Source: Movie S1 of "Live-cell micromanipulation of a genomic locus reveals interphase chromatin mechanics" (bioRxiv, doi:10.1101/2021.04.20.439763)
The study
The authors inject GFP-labelled ferritin magnetic nanoparticles into nuclei of living human U-2 OS cells. A linker protein (TetR, mCherry, anti-GFP nanobody) tethers them to one artificial array of about 19,000 tetO sites on chromosome 1 (1p36). Cells sit on a coverslip with magnetic pillars, which act as local magnets only while an external magnet is in place.

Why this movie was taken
It gives examples of the 30-minute pull-release scheme: magnet on for about 30 min, then off for up to 30 min, nominally one z-stack every 2 min. Four cells are shown side by side, one plane each. Gray: SiR-DNA (DNA stain, band-pass filtered). Green: raw GFP-ferritin fluorescence, marking the locus. Images were rotated to align the force vertically and corrected for cell drift. Arrows indicate when force is exerted; labels give the magnet state and seconds from force onset. Each panel has its own clock, and the third is blank by the last frame. No scale bar is visible in the frames seen.

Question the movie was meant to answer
How, if at all, do the locus and the surrounding DNA respond when a magnetic force is applied and then removed?

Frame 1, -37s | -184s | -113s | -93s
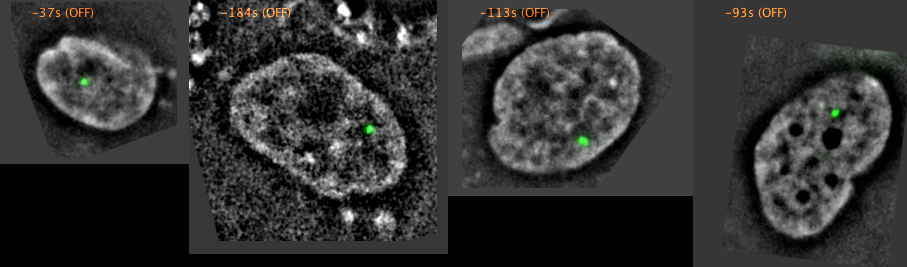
These are four living interphase nuclei whose chromosomes are decondensed and share the nucleus with nucleoli and other bodies. SiR-DNA shows uneven chromatin, with denser patches and, most clearly in the second nucleus, a DNA-rich rim, probably heterochromatin at the lamina. The round DNA-poor holes, sharpest in the fourth nucleus, are probably nucleoli. Band-pass filtering exaggerates such contrasts, so they are not a direct measure of DNA density.

In each nucleus, GFP-ferritin is concentrated in one compact spot, as expected if TetR linkers hold many particles on the tetO array at 1p36. The locus lies in the interior of the first and fourth nuclei, beside a DNA-poor hole in the fourth, and closer to the edge in the second and third, so each will meet different surroundings.

Normally, thermal and ATP-dependent motions jostle a locus, while its own chromosome and neighbouring chromatin limit its travel. The pull tests that limit: a stiff, crosslinked gel should barely yield, a viscous polymer should let the locus creep, and stored elastic strain should draw it back on release.

All four clocks precede force onset with the magnet off, so this is the unpulled reference state; one frame cannot reveal spontaneous motion.

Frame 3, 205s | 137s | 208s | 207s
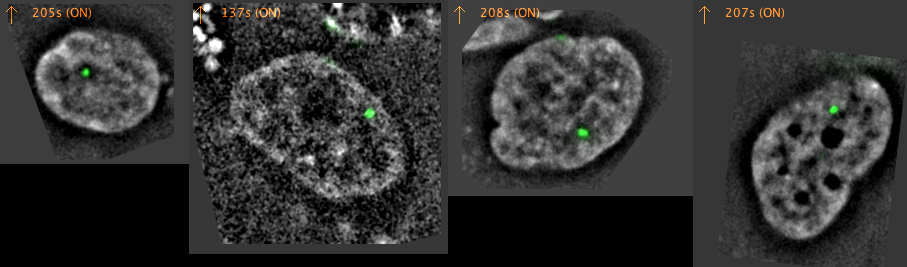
With the magnets on, the tethered locus yields toward the force in all four nuclei within minutes, so the surrounding chromatin is not a rigid gel at this scale. The second locus travels farthest, about a tenth of its nucleus's height, and is still advancing at 137 s. The third makes most of its move by 88 s and then stalls, while the fourth creeps only slightly away from its large DNA-poor hole. These differences probably reflect unequal force and local obstruction. The first locus also advances, more slowly after 85 s, but its nucleus rounds up and loses a dense DNA ridge, so reshaping or a focus change may contribute.

GFP-ferritin also appears at the magnet-facing nuclear edge in the second and third nuclei, and outside the second; these are probably unbound particles drawn by the magnet.

The main SiR-DNA landmarks of the third and fourth nuclei largely persist, so the locus moves through or locally deforms chromatin without dragging it wholesale. Only release can separate elastic from viscous responses.

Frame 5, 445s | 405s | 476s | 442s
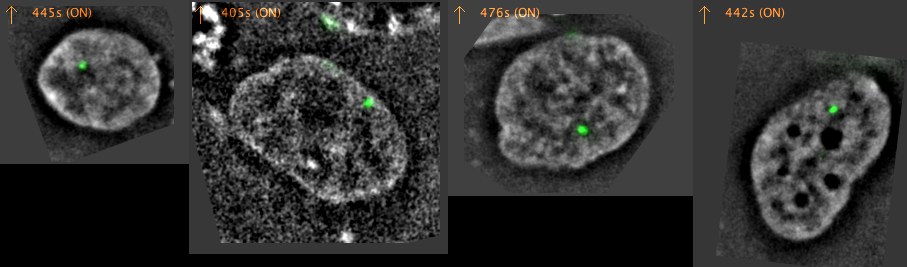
The pull now splits the four loci: two keep creeping under sustained force and two have nearly stopped. The second locus climbs more slowly than before and by 405 s is up against the DNA-rich rim, where peripheral heterochromatin and the lamina could block it. A locus nearing its magnet should feel equal or greater force, so the slowing suggests growing resistance, probably from neighbouring chromatin and its own stretched chromosome.

The first locus advances by about 7% of its nucleus's height and closes on the magnet-facing edge by the same amount. Its outline now barely changes, so reshaping is a less likely explanation than earlier, though its shifting chromatin pattern leaves some focus change possible.

The third locus gains little, about 2% of its nucleus's height and all by 356 s, and the fourth does not measurably move relative to its stable DNA-poor holes. Elastic balance, local obstacles or weak force could each hold them there.

GFP-ferritin remains at the magnet-facing edge of the second and third nuclei, consistent with the nuclear envelope retaining unbound particles.

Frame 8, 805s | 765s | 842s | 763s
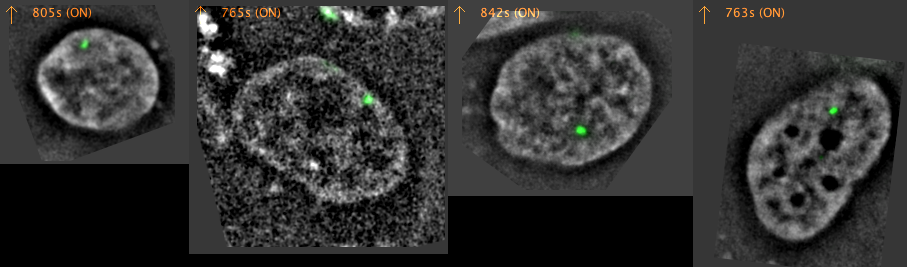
The first locus is still yielding to the pull, while the other three are essentially held in place under the same sustained force. It barely moves from 445 to 565 s, then advances by roughly a fifth of its nucleus's height by 805 s, nearing the magnet-facing edge. This pause and renewed advance look less like smooth viscous creep than like a local constraint giving way, perhaps an entanglement or chromatin contact letting go; stronger force closer to the magnet could add to it. At 686 s the spot dims and the nuclear outline is briefly dented beside it, but by 805 s both the near and far edges are back where they were at 565 s. Nuclear reshaping therefore did not carry the locus, although a focus change could still distort its path.

The second locus gains only marginally at the DNA-rich rim, consistent with peripheral chromatin and the lamina acting as a barrier. The third stays put although the surrounding chromatin texture rearranges, and the fourth keeps its distance from the large DNA-poor hole. Their arrest could reflect elastic balance or obstruction.

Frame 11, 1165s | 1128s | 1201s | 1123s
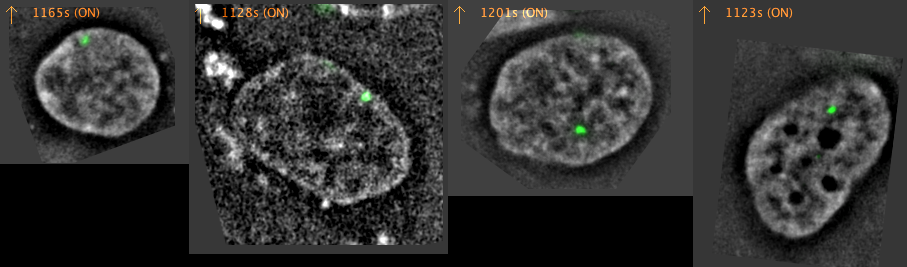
All four loci have slowed to a near standstill although the force is still on. A stall of a few minutes does not prove a balance of forces, because a pulled polymer can slow continuously as more of its chain is drawn in. The first locus makes the only clear gain: its renewed advance has decayed to a few percent of the nucleus's height by 1045 s, and it then barely moves, still about a tenth of the nucleus's height short of the magnet-facing edge. The chromatin left in that gap may resist it, but contact with the lamina is not shown. In the second nucleus the locus lies closer to the rim and shifts only slightly along it. The first nucleus also lengthens slightly on its far side, by spreading or a focus shift, but this does not carry the locus with it.

The third and fourth loci stop well short of any edge, so the envelope cannot be what holds them. In the third nucleus, chromatin patches beside the locus regroup by 959 s without releasing it, which suggests restraint by its own chromosome or longer-lived contacts, or simply too little force. Only removing the magnet will show how much of this is stored elastic strain.

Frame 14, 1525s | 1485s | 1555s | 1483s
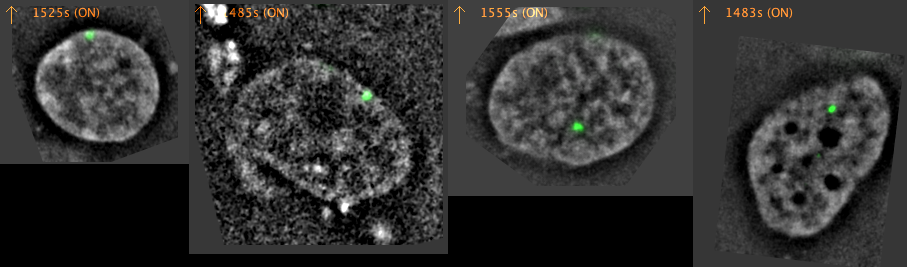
The first locus is still creeping under the sustained pull, while the other three hold their positions or nearly so. It closes most of its remaining gap to the magnet-facing edge, gaining about a twentieth of the nucleus's height in small steps, and by 1525 s it lies against the rim. The chromatin that lay between locus and rim therefore gave way slowly, probably by being compressed or displaced. The spot blurs at 1286 and 1405 s and the nucleus rounds slightly, so focus and reshaping may contribute.

The second locus stays at its rim, whose SiR-DNA outline weakens, perhaps from focus or bleaching. The third gains about 2% in one step between 1320 and 1436 s, and some chromatin next to it shifts the same way, so local chromatin motion may account for part of this. The fourth keeps its spacing from the large DNA-poor hole.

After roughly 25 min of force, none slips back, but whether the restraint is elastic still awaits release.

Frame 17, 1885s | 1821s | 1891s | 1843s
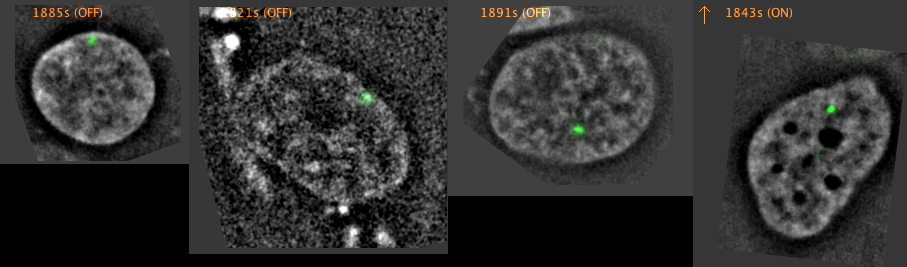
Force has now been removed from the first three nuclei, and their loci begin to slip back, the first sign that some of the pull was stored as elastic strain. Up to the last magnet-on views, all four loci hold position, so even the first had stopped creeping at its rim. The third's last pulled view is at 1676 s and is shown twice, so for over 200 s its behaviour around release is unseen.

By 1885 s the first locus has left the rim, retreating about 3–4% of its nucleus's height, far less than its total advance. The third drops back by about 2% within a stable outline, suggesting that its arrest in the interior was at least partly elastic. The second moves only about 1%, and its spot dims and blurs, so defocus or adhesion at the periphery could mask recoil. Chain tension probably drives these retreats, while viscous drag and rearranged contacts slow them; jostling cannot yet be excluded.

Rim GFP-ferritin in the third nucleus almost vanishes on release while its locus dims only slightly, so particle dispersal explains this better than bleaching. In the second nucleus the rim signal was already dwindling under force before it disappeared, so release alone does not explain its loss. The fourth locus, still pulled, stays beside its DNA-poor hole.

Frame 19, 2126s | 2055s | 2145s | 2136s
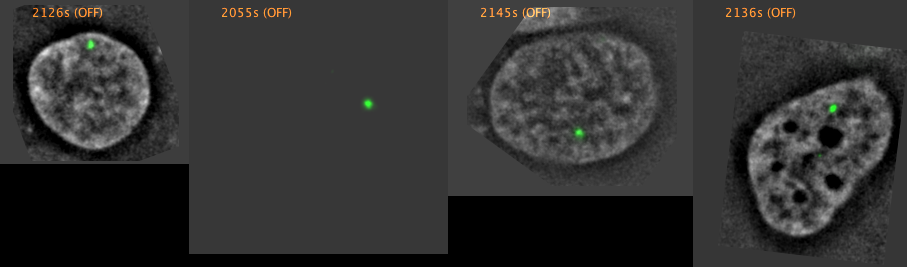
Three of the four released loci keep recoiling, which supports stored elastic strain over chance jostling, although the return is slow and partial. The first backs away from its rim by roughly another 4% of its nucleus's height, mostly by 2005 s. The third retreats about 2% within a stable outline, also mainly in the first two minutes. This slowing fits chain tension relaxing against viscous drag, with rearranged contacts perhaps retaining the rest.

The second locus, once in focus again, has slipped back by about 2% at 1935 s and apparently as much again by 2055 s. Its recoil therefore weakens the idea of firm adhesion at the rim. SiR-DNA is missing from that last view, an absent channel rather than DNA loss, so the later step cannot be checked against the nucleus.

The fourth locus is now released too but keeps its spacing from the large DNA-poor hole through 2136 s. It moved little when pulled, so probably little strain was stored there.

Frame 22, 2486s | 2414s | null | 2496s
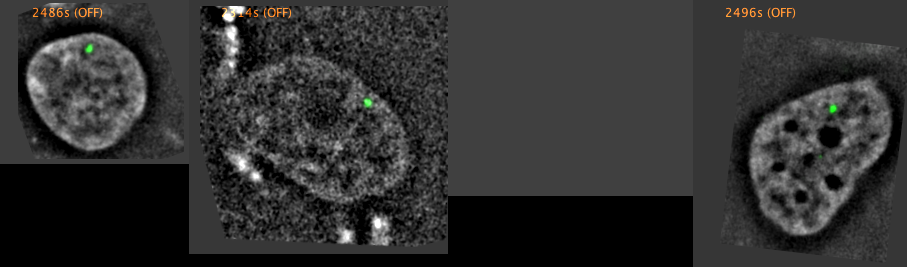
Recoil is now slow or finished in every cell, having decelerated steadily since release. The first locus still backs away from its rim in small steps through 2486 s, gaining another 3% or so of its nucleus's height within a nearly constant outline. This steady drift favours residual chain tension working against viscous drag over random jostling. Its whole retreat forms one smooth, slowing curve, so these sparse views do not require separate fast and slow relaxation processes, although a polymer chain is expected to have many relaxation times.

The third locus slips by about 1–2% more before its record ends at 2391 s, which brings its return to more than half of its pulled advance, the most complete recovery of the three that clearly moved. Spot and SiR-DNA both fade there, so the last small gain is uncertain.

The second locus stays put from 2055 s onward. The SiR-DNA, though noisy, shows it still close beneath the rim, so its recoil was partial; local crowding or rearranged contacts may retain it. The fourth keeps its distance from the large DNA-poor hole, consistent with little stored strain.

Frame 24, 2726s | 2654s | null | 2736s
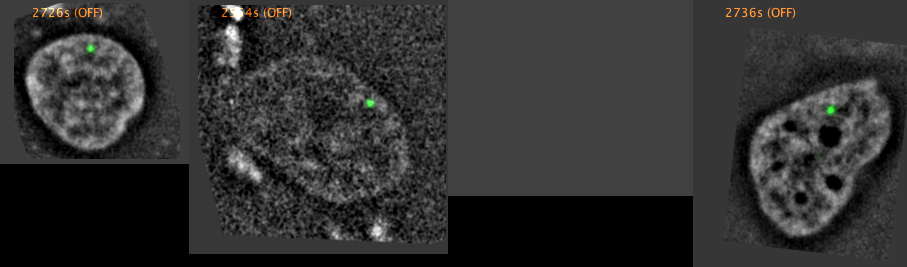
The first locus has now joined the others near standstill, so the slow tail of recoil seems to be ending well short of full recovery. From 2486 to 2726 s it keeps nearly the same distance from the magnet-facing rim, shifting only slightly sideways, and has regained about a quarter of its advance. Chain tension has probably fallen too low to overcome drag or rearranged contacts, though a return too slow to resolve here remains possible.

The second locus also holds its place beneath the rim through 2654 s, as far as its weak SiR-DNA allows. The fourth comes closer to the large DNA-poor hole by about 1.5% of its nucleus's height, mostly in the last view, which nearly restores the spacing it had before force. One late view cannot tell delayed recoil from jostling, and part of the change is the hole itself shifting.

Both clearer nuclei still change shape: the first gains a notch on its far flank by 2605 s, and the fourth's indented flank, on the side that was already cleft before force, deepens further. Cytoskeletal forces could cause this. The first locus does not visibly respond, whereas in the fourth reshaping may contribute to the small change beside the hole.

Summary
Interphase chromatin limits how far and how fast a locus travels, through chain connectivity, neighbouring chromatin and the nuclear periphery. Magnetic force on the ferritin-loaded 1p36 array tests those limits in four living nuclei. Within about 200 s of force onset, every locus shifts toward its magnet, by very different amounts. The first crosses much of its nucleus unevenly, pausing at 445–565 s, advancing strongly by 805 s and reaching the rim by 1525 s. The second rises quickly to its DNA-rich rim by about 405 s and then barely gains. The third stalls in the interior, and the fourth moves only slightly away from a large DNA-poor hole, probably a nucleolus.

After release (by 1885, 1821 and 1891 s in the first three), those loci retreat, fastest in the first few minutes. The first keeps drifting until about 2486 s, and the second is nearly still from 2055 s. The third is still creeping back slightly near the end of its record at 2391 s. The array thus behaves as part of a viscoelastic polymer: it yields, stores some strain, and relaxes slowly and incompletely.

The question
Partly answered. Force moves the locus, clearly in the first three nuclei (before force versus 405–476 s and 1485–1555 s). Release brings partial recoil that differs between cells: about a quarter of the advance in the first and second by the end, but more than half in the third by 2391 s. Incomplete return does not by itself require lost or rearranged contacts. By simple calculation, an ideal long elastic chain in a viscous medium would also have recovered only about half at these times. The first two fall below that, so extra retention near the rim is possible. The fourth's displacement is small, about 2% of its nucleus's height, and its spacing from the hole returns nearly to the starting value only in the last view, so its recoil is unproven.

Surrounding DNA is not visibly dragged along as a block: chromatin beside the third locus shifts far less than the locus in its first move, and the fourth nucleus's DNA-poor holes keep their arrangement. Fine local deformation remains unresolved. In the paper's other movie, of another cell, the locus wanders before force by only about a tenth of its first 100-s pull and then falls back by nearly half of that pull on release, supporting a force effect beyond jostling. Here, single planes, focus changes, nuclear reshaping, fading SiR-DNA, unknown forces and only one pre-force view per cell prevent measuring stiffness or viscosity.

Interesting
1. The first locus pauses, then jumps between 565 and 805 s. A contact or entanglement may have given way. Confidence is moderate at best: the nuclear edges are in the same place before and after, so reshaping did not carry it, but focus changed midway. Fast 3D tracking at known constant force, with and without cohesin depletion or topoisomerase II inhibition, could test this.

2. GFP-ferritin gathers at the magnet-facing rim of the second and third nuclei during force. Unbound particles probably percolate through chromatin and are retained by the envelope. In the third nucleus the signal almost vanishes on release while the locus stays bright, which argues against bleaching. In the second it dwindles before release, so that loss is ambiguous. Resolution cannot place the particles inside or outside the envelope. Cells lacking the linker or tetO array, with repeated magnet cycles and a lamina marker, would test it.

3. Nuclei reshape without matching large locus motion: the first rounds early and gains a far-flank notch by 2605 s. The fourth's flank is cleft before force, smooths during the pull and indents again late, so magnet state need not drive it. Cytoskeletal forces may deform the edge while interior chromatin dissipates the strain. Confidence is low. Imaging actin and lamin in unpulled cells, with and without actomyosin inhibition, could test this.

